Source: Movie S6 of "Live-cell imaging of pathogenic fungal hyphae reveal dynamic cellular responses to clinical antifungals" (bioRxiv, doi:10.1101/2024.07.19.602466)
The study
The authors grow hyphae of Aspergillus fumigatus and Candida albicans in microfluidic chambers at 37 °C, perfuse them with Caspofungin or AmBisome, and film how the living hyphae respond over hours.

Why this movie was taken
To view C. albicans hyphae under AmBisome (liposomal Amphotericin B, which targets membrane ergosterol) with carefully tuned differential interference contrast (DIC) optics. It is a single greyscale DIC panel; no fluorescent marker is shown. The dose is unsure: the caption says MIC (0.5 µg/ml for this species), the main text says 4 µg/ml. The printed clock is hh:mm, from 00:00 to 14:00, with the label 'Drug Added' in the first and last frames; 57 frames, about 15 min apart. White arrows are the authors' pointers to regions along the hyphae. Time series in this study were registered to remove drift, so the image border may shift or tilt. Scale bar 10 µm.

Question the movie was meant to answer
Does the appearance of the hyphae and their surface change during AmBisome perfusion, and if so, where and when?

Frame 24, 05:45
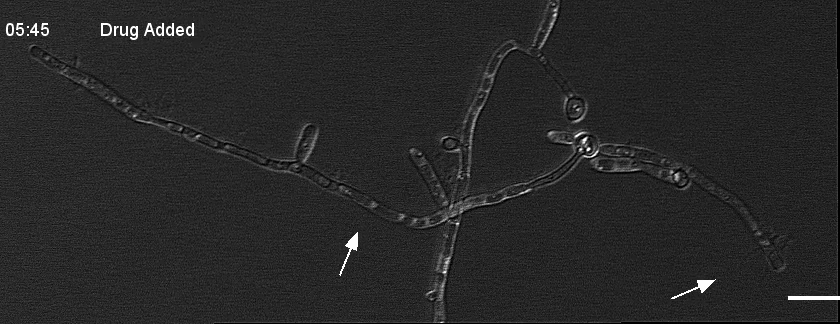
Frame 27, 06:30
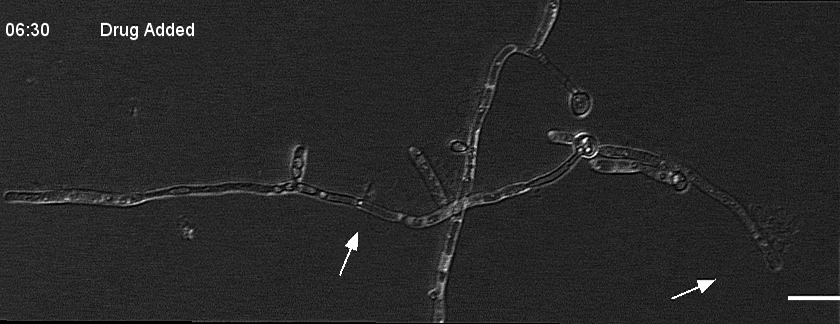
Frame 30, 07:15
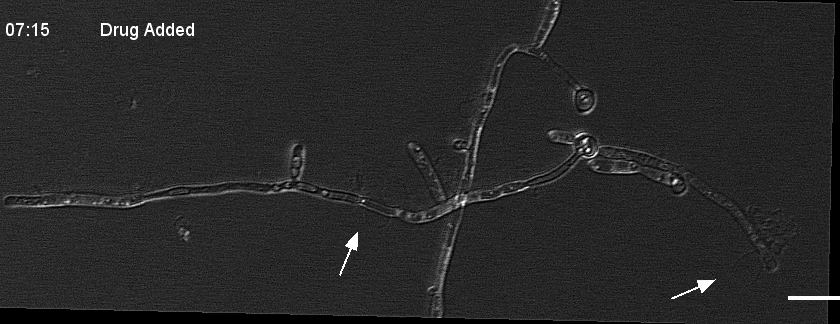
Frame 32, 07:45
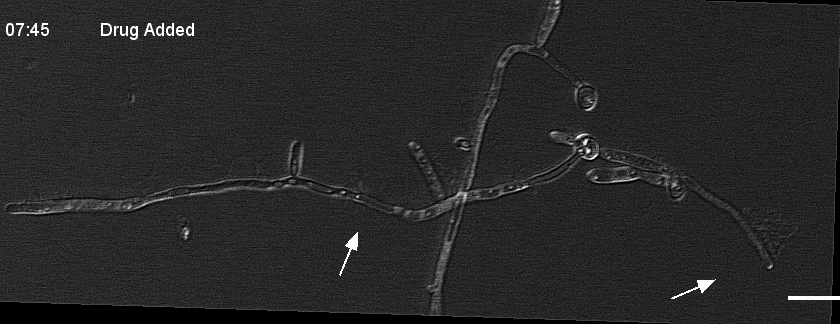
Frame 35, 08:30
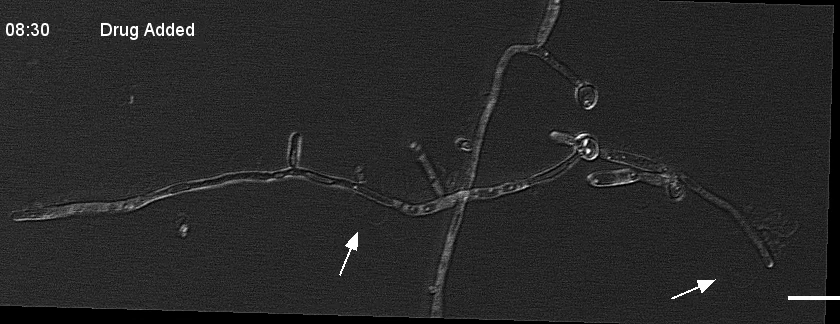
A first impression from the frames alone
Curling threads rise beside the hypha behind the tip, not at the apex, and stay anchored for about nine hours. Seen: the tube is bare at 05:00. By 05:15-05:30 irregular threads stand on one side just behind the tip. They spread by 06:00, then rearrange without leaving, and the tip outline survives. The long hypha's tip shows no tangle of this size. Known: amphotericin B extracts ergosterol and AmBisome brings its own lipid. Inference: membrane tubules or myelin-like lipid strands may be extruded through a local weak zone of the wall, such as young wall behind the apex or a septal site. Long, flexible threads fit this better than granular cytoplasm. Drug lipid snagged on the wall remains an alternative.

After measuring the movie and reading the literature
Drug-treated fungus carries lasting threads near one tip
In one Candida hypha exposed to liposomal amphotericin B, a tuft of thin looping threads appears suddenly on one flank just behind the tip and stays attached for almost nine hours; it is the only such dense tuft among six free ends in one movie, smaller threads appear elsewhere, and the authors already point to it as a lipid-like protrusion.

The tests that would name these threads cannot be run here: there is no membrane dye, labelled drug lipid, wall stain, or empty-liposome control. What follows is one tuft, on 1 of 6 viewable free ends, in one movie.

Candida hyphae under AmBisome fill with vacuoles, stop growing, and later lose their internal structure. The shorter hypha also acquires an external tuft. Its distal flank is bare at 05:00 and carries curled threads at 05:15. Contrast there, relative to blank background, rises from 1.16 to 1.93 in that interval, reaches 2.57 at 06:00, and never falls below 2.37 through 14:00; the mirror flank changes only from 0.98 to 1.29. The tuft spans about 60 px of tube, starting 9-11 px behind the tip, while the area just ahead of the tip stays near background at 1.11. The observation is real.

Several results go against the first reading. The threads are steadier than described: most successive frames correlate at 0.72-0.85, and most dips coincide with tracking dips, probably focus; one lasting change accompanies an altered tube and lower sharpness at 07:30-07:45. The tip keeps its outline only until then. Loops stand beside the long hypha from 01:00, far behind its tip, and at the other arrow from 06:00; faint arcs appear on the short hypha's opposite side; small material lies near the long tip. This weakens a young-wall origin, and no septum could be seen at the tuft.

The shapes suggest a flexible, probably lipid-rich strand (inference). Whether the lipid comes from the plasma membrane, ruptured vacuoles, or the liposomes is untested. Of three other movies opened, none shows a thread tuft; Movie 2, also AmBisome, has unresolved external material on one hypha, and the other two are too coarse to serve as negatives.

The authors saw this. The preprint describes lipid-like, balloon-like protrusions, cites this movie and arrows this tuft. The journal version, the nearest paper opened, calls them refractile lipid-like protrusions seen only in AmBisome-treated C. albicans. Figures 1, 2 and 3 show none of it. An electron-microscopy study of AmBisome liposomes crossing the wall makes outward passage conceivable but does not show it.

What remains is modest and descriptive: thread shape, position behind one tip, and about 8.75 h of attachment, none stated in the passages read.

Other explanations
These overlap, so the figures need not sum to 100%.
1. AmBisome lipid, with or without extracted sterol, assembling or snagging on the wall: about 25%. For: lipid is perfused continuously; threads appear late and persist under flow. Against: abrupt local onset. Not excluded.
2. Leaked cytoplasm or ruptured vacuole membrane from local lysis: about 20%. For: vacuole structure in the tube is lost around these hours. Against: thread shape and no collapse at 05:15.
3. Shed wall fibrils or polysaccharide: about 10%. For: they would stay attached and static. Against: weak DIC contrast expected; no precedent in papers read.
4. Passing debris caught on the hypha: about 5-10%. For: debris does drift by (frames 12, 26-57). Against: stepwise growth over frames 21-25.
5. Imaging artefact: under 2% for the tuft, since blank and mirror regions do not follow. Focus explains most of the apparent rearrangement.

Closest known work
Nearest, opened: PMC12884456, the journal version of the source (J Microsc 2025). Same phenomenon and Movie S6 cited; in the passages read it says 'refractile lipid-like protrusions' in place of 'blebbing', and that only AmBisome-treated C. albicans showed them. Left as new: thread shape, position behind one tip, and duration, for one tuft.
PMC5801470 (opened by keyword): AmBisome liposomes cross the C. albicans wall intact in electron micrographs; wall remodelling may also let vesicles out. Same drug and species; 60-80 nm liposomes, not long external threads.
PMC7762259 (not opened, abstract): amphotericin B extracts ergosterol from model bilayers; no cells or threads.
PMC6081385 (not opened, abstract): lipid nanotubes in deflated vesicles; no drug or fungus.

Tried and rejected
Registration or focus artefact: rejected for the tuft, accepted for most of the 'rearrangement'. Septal origin: no septum identified in enlarged frames 18-29. Young-wall origin: weakened by threads far from tips from 01:00. Automatic tip finding failed and is not used. The first long-hypha box is contaminated by the moving hypha in frame 3 (2.33), so that site rests on images. The apex-cap value before onset is contaminated and not used as a baseline; some end crops in a check miss their target, so the 1-of-6 count also relies on checks. Control movies too coarse for a negative. Searches for polyene-induced external threads found nothing closer than the source's journal version.

